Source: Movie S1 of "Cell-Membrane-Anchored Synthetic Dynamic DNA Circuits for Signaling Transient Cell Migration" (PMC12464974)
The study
The authors attach four DNA components to living MCF-7 human breast cancer cells through aptamers that bind the Met receptor. A DNA fuel strand (T1′) is designed to rearrange the components so that Met receptors are brought together; a nicking enzyme (Nt.BbvCI) is designed to cut the fuel and return the circuit to its resting state. They test what this does to the cells.

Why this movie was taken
Movies S1–S4 go with the tracking of single cells over successive 2 h intervals, without fuel and at different times after it is added. The text does not say which interval or condition each movie shows, so whether fuel is present here is unsure. The frames are a single grey transmitted-light field of scattered cells, 512 by 512 pixels, with no fluorescence colours, clock, label or scale bar; the file holds about 8 distinct images. Frame interval and scale are not given.

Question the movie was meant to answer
How much, if at all, do individual cells move or change shape during this interval?

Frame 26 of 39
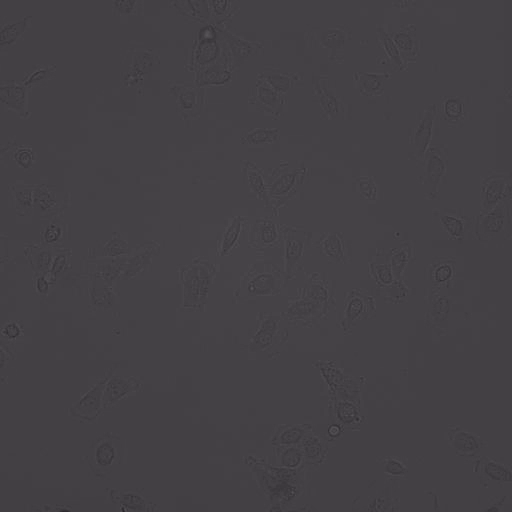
These are living MCF-7 breast cancer cells, each carrying Met, a receptor tyrosine kinase, in its plasma membrane. Met is normally activated when its ligand HGF draws receptors together, so that their kinase domains phosphorylate one another. In other epithelial cells, the resulting Ras-ERK, PI3K and Rac signalling drives actin-based protrusion, loosens cell-cell junctions and promotes migration. Here aptamers tether DNA components to Met; the fuel strand is designed to pair receptors without HGF, and Nt.BbvCI to cut the fuel and release them. The test is whether that switch reaches the cytoskeleton as movement or shape change, though whether fuel is present here is unknown.

The population is sparse and mostly attached, as single cells and small contacting groups with open substrate around them. Many cells are flattened, with faint thin margins around a thicker nuclear region; others are spindle-shaped with tapered ends, suggesting polarized adhesion. A few are compact and round, perhaps weakly attached, entering mitosis or dying. MCF-7 cells usually form cohesive islands, so this dispersal could reflect low seeding density or earlier scattering. Contrast comes only from refraction, so Met and the DNA are invisible, and one frame cannot reveal motility; these positions and outlines are the baseline.

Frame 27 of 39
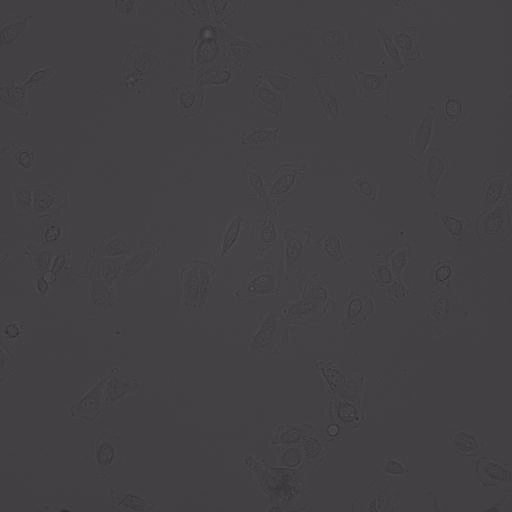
Over this step the cells hold their positions: nuclear regions, spindle axes and neighbour contacts stay almost unchanged, so no cell clearly migrates and no group scatters. Focal adhesions and, within the groups, cell-cell junctions are probably holding cell bodies in place. Some thin margins look slightly redrawn, for example in the central contacting group and in a granular cell near the upper left. This could be actin-driven ruffling without net traction, but the change is close to the contrast and compression limit, so I would not call it protrusion.

The compact round cells neither flatten nor divide. That leaves weak attachment, mitotic arrest or death open, as well as a mitosis still in progress if the step is short. Such stability suits MCF-7's usually low motility, but it cannot show whether Met is inactive: receptor pairing and early kinase signalling would be invisible here and could precede movement.

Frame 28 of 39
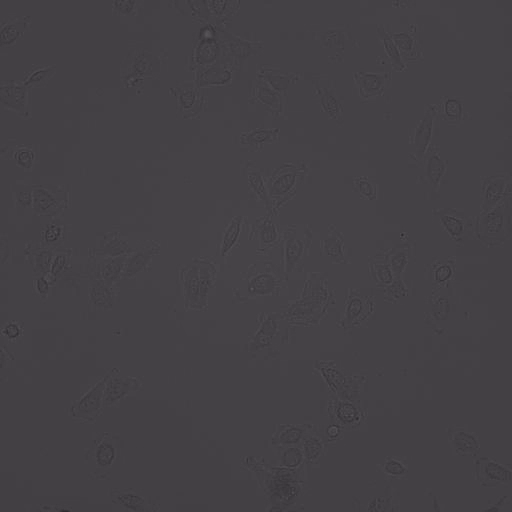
The cells remain anchored while some appear to remodel locally. Nuclear regions and spindle axes across the field stay within a small fraction of a cell length of where they were, and no group disperses. In the central contacting group, the lower cell's tapered end loses its distinct dark tip and its margin is redrawn. The dense clump near the bottom also looks more compact, with its texture gathered nearer its centre. Local actin turnover, partial retraction or vesicle movement could do this without shifting adhesions enough to carry the cell body. A slight focus change or compression could also alter such faint edges, so I treat these as possible shape changes, not established ones.

The compact round cells still neither spread nor divide. A second step with little displacement strengthens the case against rapid scattering over this short stretch, but gives no direct information about Met pairing or whether fuel is present.

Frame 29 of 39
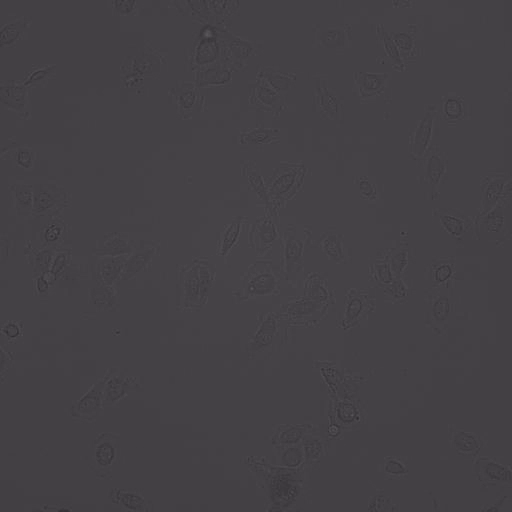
The cells hold both their bodies and, as far as this contrast allows, their spread area, so adhesion at the margins seems to be as stable as adhesion under the nucleus. Right of centre, one flattened cell looks more spindle-like because its side margin is faint and its tapered end dark. Both features were already present at frame 26, and the margin can still be traced, so this is not good evidence that a lamella has retracted. The cell more likely keeps a thin lamella on one side and an anchored tail on the other, a shape that needs balanced adhesion and contraction but no net movement. In the touching pair beside it, the upper cell's rounded cap is easier to see, but a thin cap was there before; compression redraws such faint edges from frame to frame.

Near the left edge, a compact round cell looks fainter and more angular. It keeps its place and its thick rim, so I would not read this as the start of spreading. Nuclear positions do not shift and contacting groups persist. Slow actin and adhesion turnover may be going on below what this contrast can show, and Met pairing is neither needed to explain the scene nor excluded by it.

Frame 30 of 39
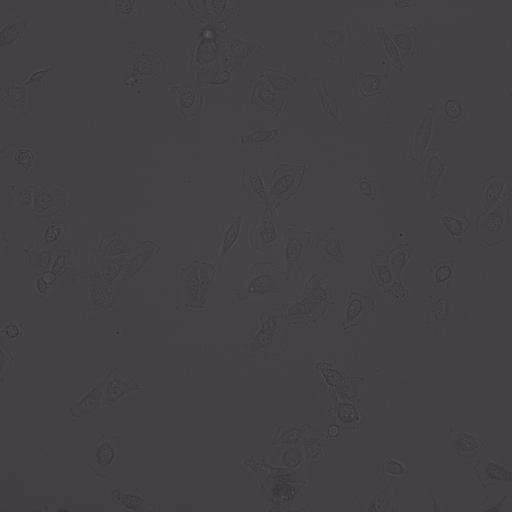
The attached cells keep their shapes, while one small round body is losing refractility. The body touches the lower group, and its brightness above background is down to about two thirds of its value at frame 26; a similar refractile body near the top of the field is not dimming, so a general change of light or focus does not explain it. A dying cell or shed fragment that leaks its contents, flattens or is being taken up by a neighbour could do this, as could a change in the body's own height; nothing here marks death or uptake.

Left of the lower centre, a flattened cell shows a flared upper margin and a straight lower edge. Both were already there at frame 26, so no new lamella is needed to explain them; the straight edge may lie between adhesions, though compression also squares off faint margins. The spindle-like cell keeps its tapered end, consistent with a retained adhesion, and the upper cell of the touching pair only loses contrast. The dense rounded bodies near the bottom were already round at frame 26, so they have not just contracted.

The left-edge cell is compact and round again, so its angular look was transient. Contacting groups hold together, there is no scattering, and Met's state stays hidden.

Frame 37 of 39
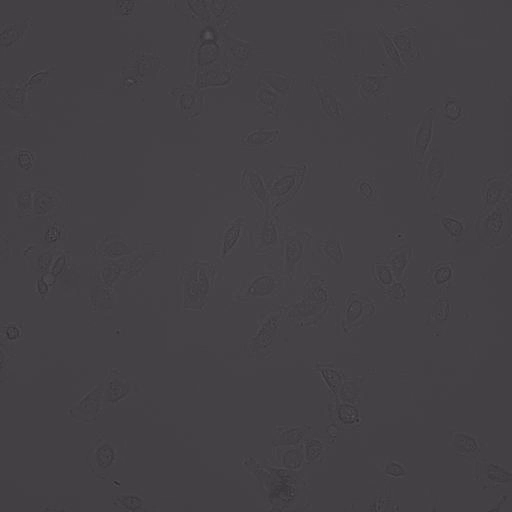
Across this longer gap the cells remain anchored and keep their spread area, while the small round body beside the lower group has faded to about half its brightness at frame 26. The cell it touches stays in place and keeps its thick rim, so the loss is confined to the body. Leakage from a dying cell or fragment, engulfment or flattening would all reduce its refraction, and I cannot choose between them.

In the central trio, the lower cell looks narrower because its broad thin skirt is faint, but parts of the skirt remain beside a nucleus that has hardly moved. The two upper cells still taper toward the shared contact, probably held by E-cadherin, as they did at frame 30. A Rac-driven widening of one cell with Rho-driven retraction of another would need a lasting change in area, and the outlines do not show one. The thin spindle near the upper left is bowed, but it was bowed in the same way at frame 26. The spindle-like cell right of centre keeps its side margin and its tail.

Compact round cells stay round, with no division seen. The whole field shifts slightly together, which is not migration; relative to one another the nuclear regions barely move.

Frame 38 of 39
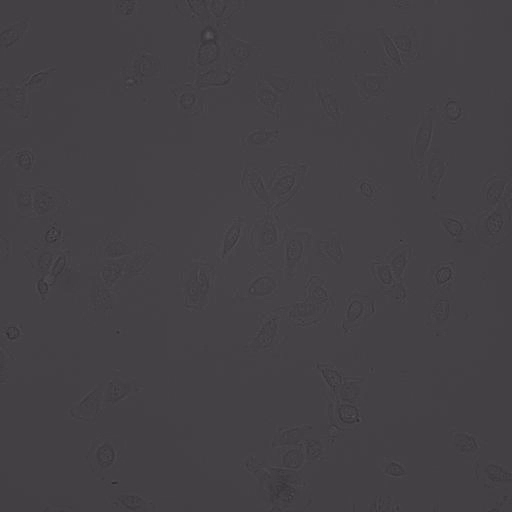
The cells stay anchored and their thin lamellae show better, which makes the stability of their shapes easier to see. In the central trio, the lower cell's broad rounded skirt is clear around an unmoved nucleus, so its faintness at frame 37 did not reflect retraction. Keeping a lamella this wide probably takes continuous actin turnover with protrusion and rearward flow in balance, though neither process is visible here. The flattened cell left of lower centre still has its straight lower edge and the flare above it, as it did at frame 26.

A lower-left cell shows a pointed process toward open substrate, but the same process was visible across frames 26 to 30, so it is a lasting feature of the cell and not a new extension. The upper-left spindle keeps its bowed shape. The spindle-like cell right of centre keeps both tapered end and side margin, consistent with stable adhesion at both sites.

The small round body beside the lower group remains faint, so its loss of refractility has lasted. Groups persist, without scattering or division; Met's state remains unreadable.

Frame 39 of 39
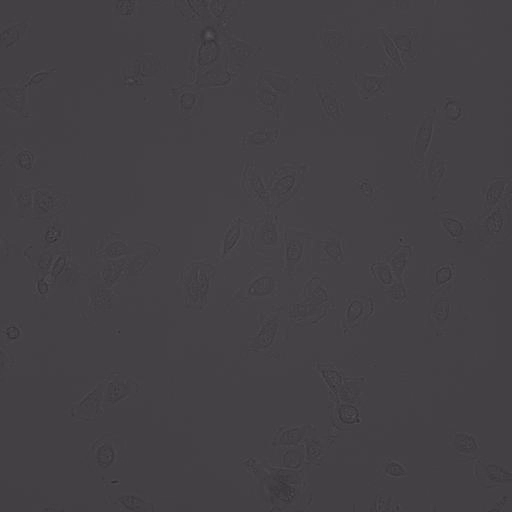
The cells end the sampled stretch still anchored: relative to one another, attached cells have moved by no more than about a twentieth of a cell length since frame 26, and contacting groups are intact. The upper-left spindle keeps its bow, and the lower-left cell's pointed process is only fainter.

In the group left of centre, one flattened cell shows a clearer nuclear region and its neighbour a rounded lamella toward open substrate, while the central trio's lower cell has a faint skirt around a fixed nucleus. An upper-right cell looks more angular. Margins gain and lose definition in different places while nuclei and contacts stay put, so fading contrast explains this better than local retraction.

The one lasting change is in the small round body beside the lower group, which is now a pale disc at about half its frame-26 brightness; it has not vanished. The compact round cells still do not divide or spread. Stable adhesion with, at most, small edge fluctuations is the best-supported reading. These frames show no scattering, but cannot tell whether fuel is absent, Met is unpaired, or signalling has not yet altered motility.

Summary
Met normally responds when HGF brings receptors together. Their kinase domains then phosphorylate each other, and in other epithelia the signalling that follows remodels actin, weakens junctions and promotes migration. Here aptamers attach DNA components to Met. The fuel strand is designed to pair receptors, and Nt.BbvCI to cut the fuel and reset the circuit. None of these molecules is visible.

The cells stayed anchored from frame 26 to frame 39, with nuclear regions, spindle axes and contacting groups nearly unchanged. Thin margins varied from frame to frame, but averaging neighbouring frames gives the same outlines early and late: the central trio's lower cell keeps its skirt, and the spindle-like cell right of centre keeps both its side margin and its tail. Most apparent edge changes are therefore lost or regained contrast. No cell divided.

The clearest lasting change is in a small round refractile body touching the lower group. It fades to about half its frame-26 brightness by 37 and stays faint, still visible, at 39. There is no clock, so frame numbers cannot be turned into minutes.

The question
For movement the movie answers clearly. Between frames 26 and 39, attached cells shift relative to one another by no more than about a twentieth of a cell length, once a small shift of the whole field is removed, and no group scatters. The file holds 39 different images, and most cells that can be matched from the first to the last also keep their relative places. The same comparison over 13 frames finds larger displacements, of up to about a quarter of a cell length, at the start of two of the other three movies (S2 and S4, if the files are in order), while the third is as still as this one. The measure can therefore detect motion, but frame intervals and conditions may differ.

For shape, no lasting change of an attached cell is established; small, brief edge movements below the contrast and compression limit remain possible. Low displacement fits either resting cells or signalling that has not yet altered motility. In MDCK kidney cells given HGF, junction loss was scored at 3 h and scattered islands at 7 h (PMC4422589), so a 2 h interval could be too short for full scattering. The movie cannot show whether fuel was present or the circuit worked.

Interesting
The small round body loses refractility while the cell beside it stays. It was already dimming before frame 26, from a much brighter, dark-rimmed sphere at the start of the file. A similar refractile body near the top does not dim, so a general focus or lamp change is not the cause. It could be a dying cell or apoptotic body losing its contents or being engulfed, or a body changing its own height. I am confident it fades, but not why. Annexin V with a viability dye, and a focal series, would test this.

In the left-edge cluster, two compact bodies flank a pale round structure whose brightness is roughly steady over the sampled frames. At the start of the file it was a brighter, dark-rimmed sphere, so an attached rounded body or bleb is more likely than a cytokinetic bridge; the flanking bodies do not move apart. Confidence is low. Membrane and DNA labels would separate these.

Many cells are isolated and spindle-shaped from frame 26, which is unusual for cohesive MCF-7. Low density, recent plating or earlier scattering could explain it. I am fairly sure of the morphology, not its cause. E-cadherin staining and density-matched cultures with and without fuel, HGF or a Met inhibitor would help.

